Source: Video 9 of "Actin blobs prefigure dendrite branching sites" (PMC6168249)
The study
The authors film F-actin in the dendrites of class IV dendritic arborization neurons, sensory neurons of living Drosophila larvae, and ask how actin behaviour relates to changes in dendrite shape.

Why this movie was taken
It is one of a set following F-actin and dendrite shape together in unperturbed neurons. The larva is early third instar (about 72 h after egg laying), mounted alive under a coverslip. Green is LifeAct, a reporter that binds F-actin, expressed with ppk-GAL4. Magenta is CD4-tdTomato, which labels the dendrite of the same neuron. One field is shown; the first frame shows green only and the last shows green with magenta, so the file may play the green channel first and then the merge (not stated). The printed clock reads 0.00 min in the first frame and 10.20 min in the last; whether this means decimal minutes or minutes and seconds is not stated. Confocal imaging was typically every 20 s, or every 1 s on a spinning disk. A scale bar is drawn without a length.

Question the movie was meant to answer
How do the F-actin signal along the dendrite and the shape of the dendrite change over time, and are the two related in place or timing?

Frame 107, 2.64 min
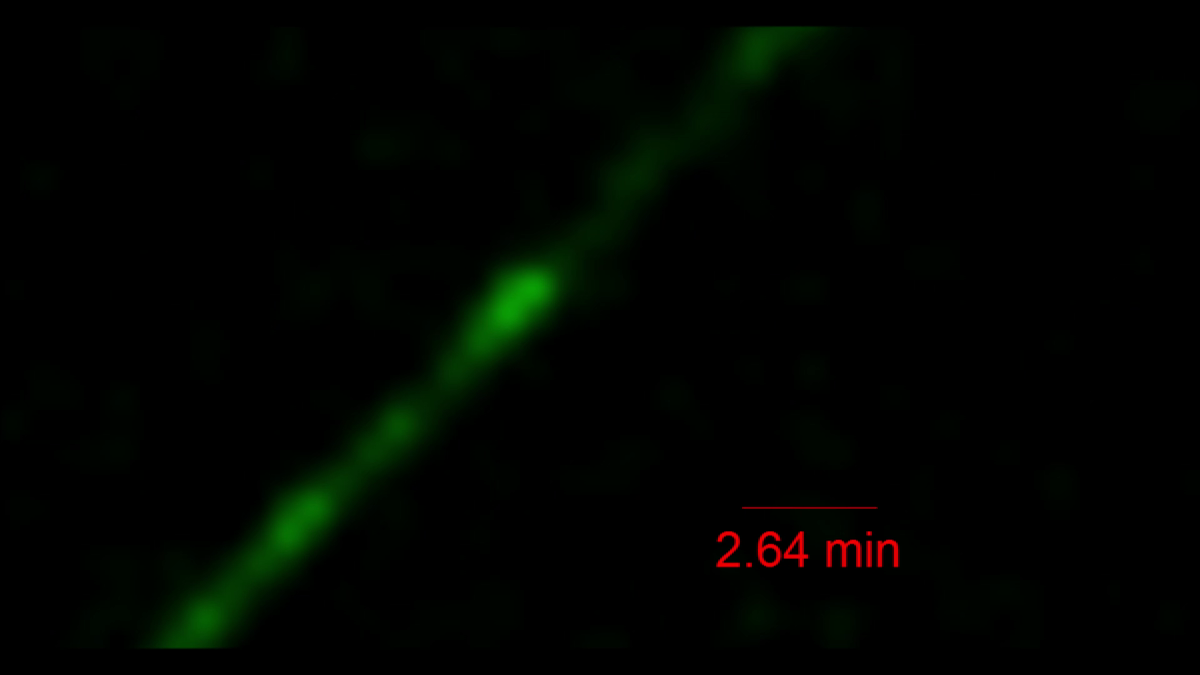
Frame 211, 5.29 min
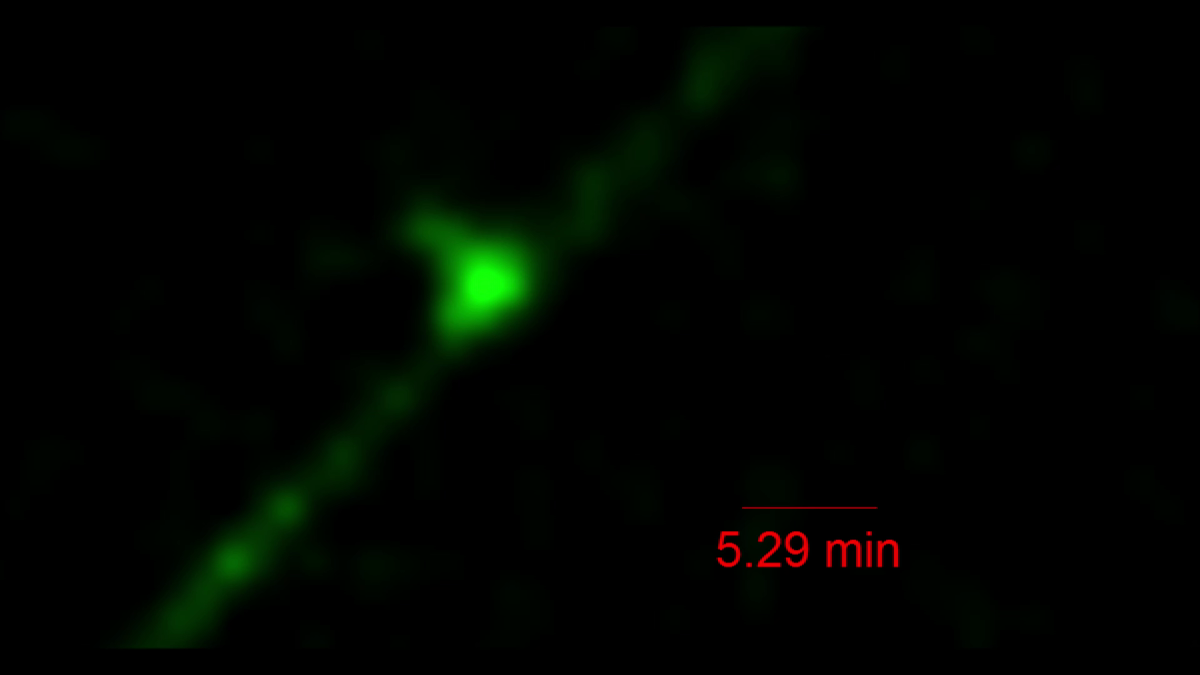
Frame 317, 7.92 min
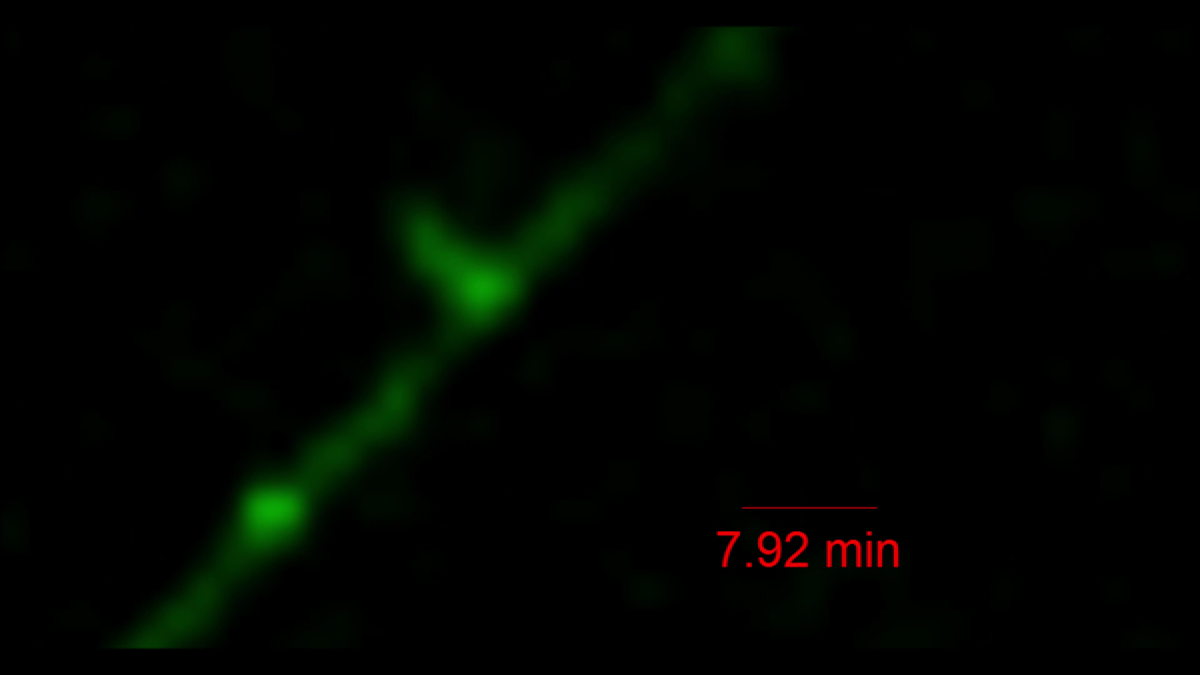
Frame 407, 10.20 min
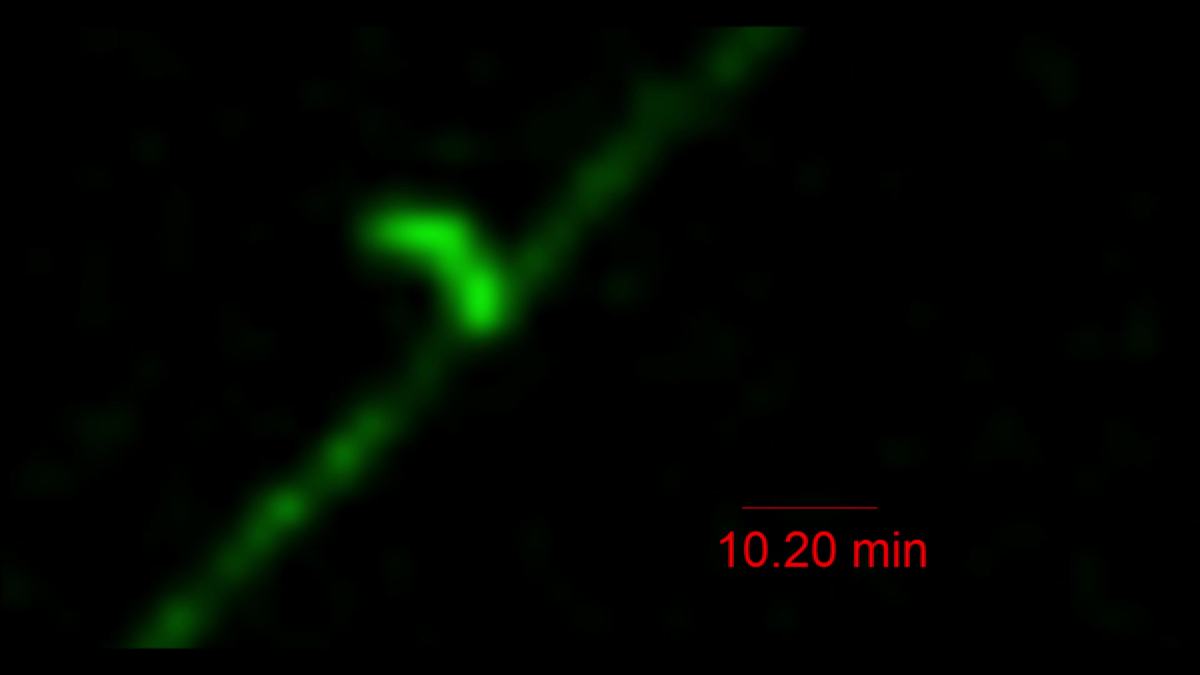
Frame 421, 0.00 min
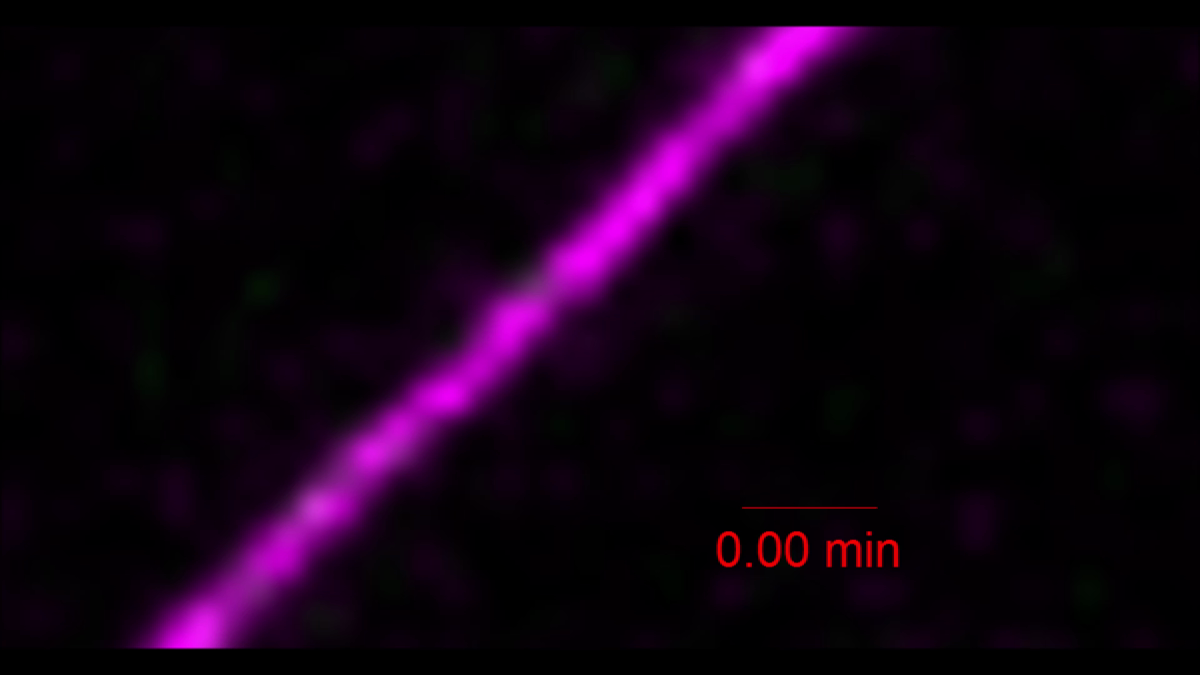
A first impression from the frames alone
Dwell time of the F-actin patch, not compaction, separates the site that branched from the one that did not. Frames: both sites pass through an elongated patch and then a compact bright spot (branch site 3.77 min, other site 7.92 min), and the two spots look alike. The branch site had kept a stationary patch from 1.51 min. The other was preceded by scattered small patches at 7.17 min, was elongated only at 7.55 min, and had dispersed by 8.30 min without a process. Established knowledge: F-actin enrichment before branching is known in these neurons, so the enrichment itself is not new. Inference: a slow permissive step, such as nucleator recruitment or loosening of the cortex, may need a patch to dwell for one to two minutes before an actin burst can deform the membrane. A dwell-time checkpoint would explain why most patches fail. There is only one success and one close failure here.

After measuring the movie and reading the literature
Longer-lasting actin patches branch more often
In this film the actin patch that sprouted a branch had lasted longer than one that faded, which fits a link the source paper already reports, but other evidence argues against a required one-to-two-minute wait.

What came out against the idea first. A required wait of one to two minutes is not upheld: the source paper's Fig. 2E puts about 46% of 41 branching events at stalls under one minute, and in Video 10 between 17 and 55 patches lasting at least 1.5 min made no branch. Imaging a nucleator alongside, the test of mechanism, cannot be done here.

The pair itself is real. On the straightened shaft, the branch site stands 2.1-3.0 times above the shaft from 1.51 to 3.40 min, tightens at 3.77 min and bulges at 4.15 min. The other is scattered at 7.17 min, elongated at 7.55, compact at 7.92 and gone at 8.30. Peak pixels are alike (176, 168), but the branch site holds more signal (437 v 296) and then jumps to 675. One success and one failure, sampled every 22.6 s, cannot say which difference matters.

Video 10 control gave a wider test: eight new branches scored by eye. A first count found no separation by dwell (P = 0.15, 0.63, 0.92). A second count, timing each patch to branch or loss, found a weak separation at some thresholds (P = 0.027-0.32 over six settings, uncorrected). Patches reaching one minute branched in 4-6 of 27-80; shorter ones in 1-2 of 50-92. The direction agrees with the paper: 24% of stalled blobs branch, 50% when stalled over a minute. Branching chance per frame was highest at 1-2 min, but on four events, and it dropped later. At one spot, two patches of equal dwell (1.89 min) had opposite outcomes. In Videos 7 and 8, long-lived patches precede branching by eye.

I also tested the rival I first preferred, a late rise in actin. It holds in Video 9, and a later paper reports a twofold rise that needs Spire (PMC12516318). In Video 10 only 1 of 8 events rose by half or more just before outgrowth, against 33% of 628 background steps, so I do not generalise it.

Seen: patch durations, amounts and outcomes, in one pair and one control neuron. Inferred: that surviving patches simply have more time to branch, which could explain the link without a clock. Untested: cause. The paper classes Video 9 as local accumulation, the minority route, and Fig. 2E may leave that class out.

Verdict: the association of dwell with success is modestly supported and already in the source; the checkpoint is not supported. Little is left as new.

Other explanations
1. Fixed checkpoint of 1-2 min (about 10%). For: Video 9 pair; rise in branching chance at 1-2 min (4 events). Against: about 46% of 41 published events under 1 min; 1-2 of 6-7 here under 1 min; 17-55 long patches fail; equal-dwell pair with opposite outcomes.
2. A late actin rise decides (about 20%). For: 435 to 437 to 675 in Video 9, 1 of 1; Spire paper reports about twofold in the last 60 s. Against: in Video 10 only 1 of 8 events rose 1.5x or more in the last step before the process, v 33% of 628 background steps (P = 0.73; at onset P = 0.64); peak height did not separate outcomes (P = 0.53, 0.81, 0.13); the source says a rise is not required. Sampling at 22.6 s and display clipping weaken this test.
3. Survival only: patches that last have more time to branch, at constant chance (about 35%, as the reason for the link). For: expected without any clock. Against: chance per patch-frame was lower before 1 min, on 1-2 events.
4. Different patch kinds: authors class Video 9 as local accumulation; the failed spot may be passing blobs meeting (about 15%, one case, untested).
5. Noise (about 5%): the failed spot is in green and merge halves, but these are the same recording, so noise is not independently excluded.

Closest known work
PMC6168249 (opened; the source): same neurons, same movie. Already reports that most stalled patches fail and that those stalled >1 min branch more often (24% to 50%). Left over: this failed spot, and age-by-age branching chance on few events.
PMC12516318 (opened, passages; Spire, class IV, 2025): stationary puncta precede about half of new branches; LifeAct rises about twofold in the last 60 s; time from Spire punctum to outgrowth varies. Same process; no comparison of failed patches by dwell in the passages read.
PMC8534399 (opened, passages; review): restates 24% and more branching with stalling.
PMC8290545 (two-step actin, C. elegans): listing only, not opened. Sturner 2019 (Arp2/3): known only as cited; not found or read.

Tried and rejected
Repeats: reduced to 28 time points. Drift: corrected across the shaft, not along it. Bleaching: tdTomato maximum 255 to about 166; LifeAct shaft baseline does not fall. Compactness: adds no signal in 2 of 2 sites; in Videos 7 and 8 compact spots (6.53 min; 7.55 and 9.06 min) loosened before later branching. My earlier preferred step, a late actin rise, did not hold in Video 10 (1 of 8) and is withdrawn as general. My earlier statement that dwell does not separate outcomes is softened after a check. Limits: one neuron; few, unblinded events; one S5 event without an earlier track at all thresholds and one S7 event without at the higher two; results depend on threshold and counting rule; the rise test has no positive control in Video 10.

